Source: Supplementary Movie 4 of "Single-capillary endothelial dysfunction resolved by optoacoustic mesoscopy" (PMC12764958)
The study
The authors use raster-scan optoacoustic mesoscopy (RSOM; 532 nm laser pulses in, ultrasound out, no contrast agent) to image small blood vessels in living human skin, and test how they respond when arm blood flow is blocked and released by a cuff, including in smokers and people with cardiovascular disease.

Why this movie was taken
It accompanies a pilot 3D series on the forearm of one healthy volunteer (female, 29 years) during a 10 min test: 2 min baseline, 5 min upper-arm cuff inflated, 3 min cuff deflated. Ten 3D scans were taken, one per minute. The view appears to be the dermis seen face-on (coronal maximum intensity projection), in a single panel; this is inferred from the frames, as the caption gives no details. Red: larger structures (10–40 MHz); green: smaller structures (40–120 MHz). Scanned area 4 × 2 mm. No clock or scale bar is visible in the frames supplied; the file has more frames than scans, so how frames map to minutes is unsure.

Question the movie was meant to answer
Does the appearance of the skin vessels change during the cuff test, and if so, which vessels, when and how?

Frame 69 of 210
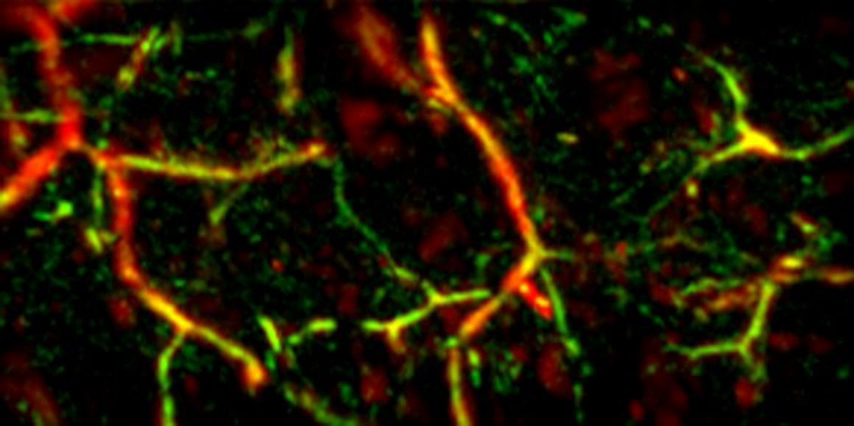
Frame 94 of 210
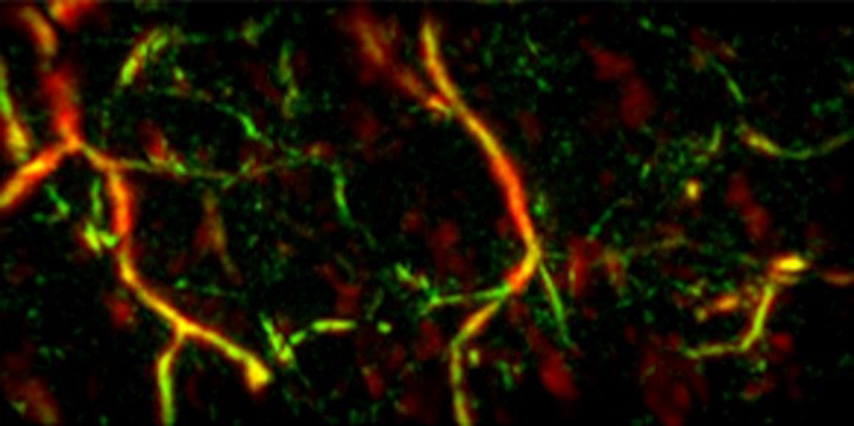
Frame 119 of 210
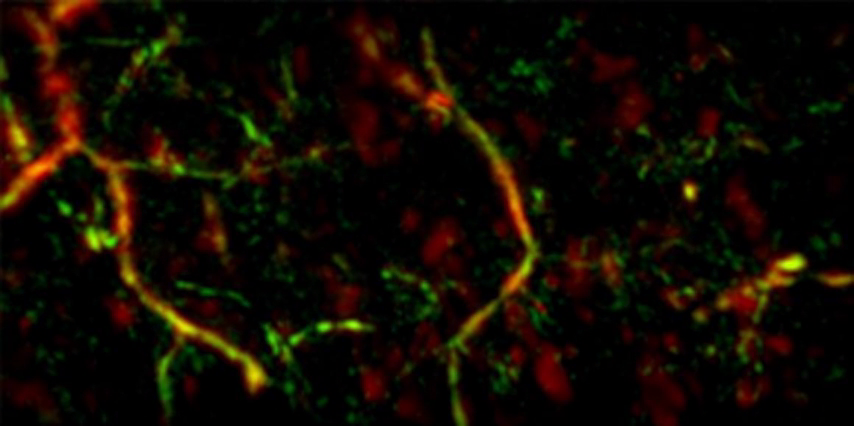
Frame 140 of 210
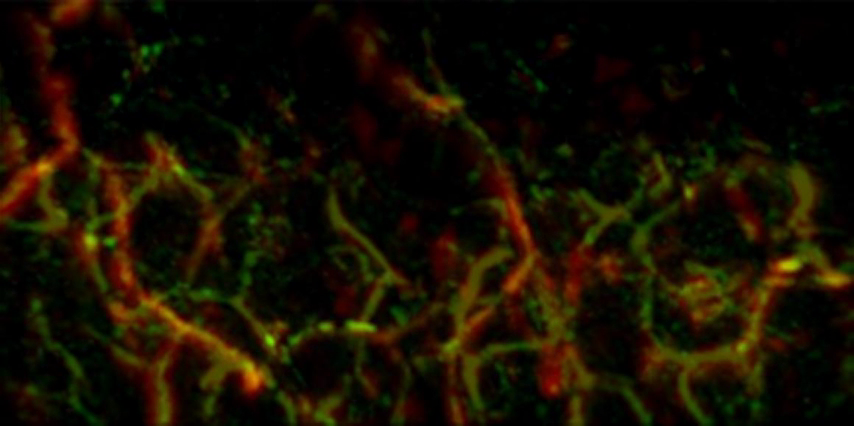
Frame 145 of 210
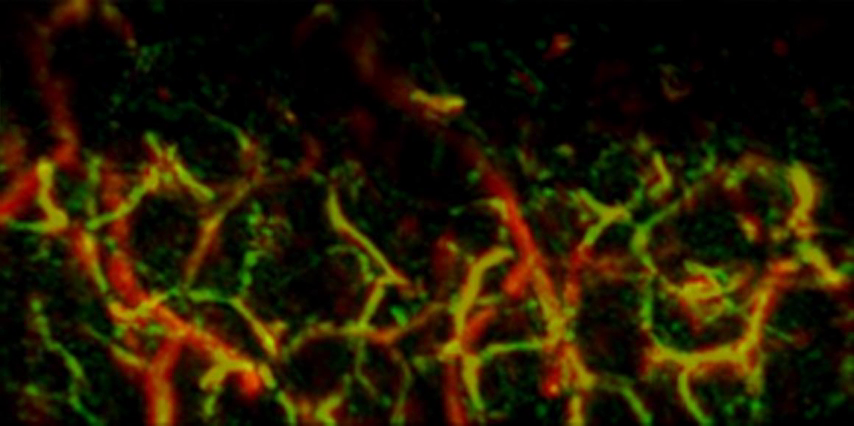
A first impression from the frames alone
Rounded low-frequency patches emerge during ischaemia and hold their positions until refilling. Seen: blurred, rounded patches, wider than the fine mesh and dominated by the low-frequency band, become conspicuous from about scan 4. Several stay at the same sites through scan 7, then are lost or hidden when the plexus refills. My notes did not explain them. Persistence between separate scans argues against purely random noise. Guesses: ascending vessels seen end-on, blood retained in vascular beds around sweat glands or hair follicles, or deep absorbers unmasked when superficial blood stops absorbing light. Display gain applied per scan could also lift fixed background.

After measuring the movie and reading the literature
Faint skin patches: fixed background, depth mostly unresolved
When arm blood flow is blocked and the fine skin vessels fade from the image, faint round patches stay at fixed places; they were mostly there already, and some sit at the uneven underside of the pigmented skin surface layer, while the depth of many others could not be settled.

The decisive tests (raw volumes with a movable slab cut, unscaled amplitudes, melanin/blood unmixing, a second volunteer) cannot be run here, so cause is inferred.

As the cuff stops flow, the fine plexus fades from this face-on view of forearm dermis and blurred red patches stand out. They are real image features as a field. The movie cross-fades about ten scans, so I compared scan frames; static panels show the same patches at 4-7 min. All six pairs among scans 4-7 correlate at 0.66-0.86, against a null of -0.01 +/- 0.07. Singly they are less steady: 18 of 22 keep half their scan-6 brightness in scan 5, 11 of 22 in scan 7, and four flicker.

They mostly do not emerge in ischaemia. Of 12 patches with little overlying fine-vessel signal in scan 3, 8 were already at half brightness and 4 were not. In gaps of the plexus the pattern matches both pre-cuff scans (0.52, 0.39; null maxima 0.24, 0.26). Patch red rises from 29 to 45 by scan 6, but pixels chosen on scan 3 do not rise, and background falls from 11-14 to about 1. Display gain is unknown.

Depth is partly testable, because Movie 3 is the side view of the same scans. In vessel-poor columns the two views agree only if rows just beneath the epidermal band are included, in 3 of 3 scans tested (scan 7: 0.92 from row 88, 0.43 from row 105). I chose those columns after seeing the profiles. The band has a scalloped underside, fixed during occlusion (profile r=0.88-0.94). Yet only 4 of 22 patches must lie there; 11 may; 7 cannot, and need deeper rows, where vessel fragments persist.

Measurements against my reading: over the full width the boundary rows barely change agreement in scans 4-5; thin-row matching also peaked deeper; the band profile does not match after release, and only weakly before the cuff; one deep spot is brighter in occlusion; the display is non-linear and the depth bound permissive.

My reading: the slab shows a mixed, mostly pre-existing background, unmasked as blood leaves: lower epidermal edge for some patches, deep vessel fragments for others, unresolved for half. The paper pictures it without comment in the passages read. The nearest paper opened, PMC13415847, already names melanin interference in a cuff test. Retained blood in particular structures stays possible at about 10%.

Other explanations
1. Deep vessel remnants or end-on vessels as the largest source (about 30%). For: 7 of 22 patches allow only deeper rows and most of the 11 ambiguous ones also allow them; deep spots persist. Against: vessel-poor columns need the boundary rows in 3 of 3 scans.
2. Blood retained around glands, follicles or papillae (about 10%). For: depth is compatible; 4 of 12 low-overlap patches were below half brightness in scan 3 and rose; deep spot (437,397) rises. Against: 8 of 12 were already there; no gland or follicle marker; two of the four risers also flicker.
3. Per-scan gain (contributor). From scan 6 to 7 patch red falls 45 to 29 and trunk 160 to 113 but side-view epidermis only 112 to 102. Gain alone cannot make fixed positions.
4. Random noise: excluded for the field (6 of 6 pairs), not for the 4 flickering patches.
5. Cross-fading: excluded by static panels.
6. Reflection artefacts: not tested; a fixed reverberation remains possible (artefact type in PMC10199419).

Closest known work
Nearest: PMC13415847 (opened by keyword): dual-wavelength RSOM in a forearm cuff test; vessels vanish and reappear, melanin biases the superficial layer and interferes with blood signal. Differs: no persistent patches in the passages read. What is left as new is only the description of fixed patches in the face-on dermal slab and their partial depth assignment.
PMC12764958 (source, read in part): patches pictured, not explained.
PMC9120110 (opened by keyword): melanin superficial in unmixed RSOM; signal quality affects boundary segmentation; no occlusion.
PMC10505608 (opened by keyword): graph-based epidermis/dermis segmentation, small isolated items removed as noise or artefact; no occlusion.
PMC10199419 (opened by keyword): shadow and reflection artefacts; overlying absorbers hide deeper objects; phantoms and mice.
PMC9605317: search hit only, not opened.

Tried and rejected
Random noise for the field: rejected. Cross-fade: rejected. Full-width matching of patch profile to thin side-view rows: inconclusive, several weak peaks, not all at the boundary. The column-maximum test was then used; it recovers visible vessels (full-width r=0.85-0.93) but discriminates depth only in vessel-poor columns, which were picked after seeing the profiles in a check, so this is not a blind test. Dark top of scan 8 as a repeat: r=0.66-0.69 only at a 16 px shift, null sd 0.16, max 0.50, so only suggestive. A first shift search returned nothing, redone at lower resolution. Line-scan movies gave no face-on test.

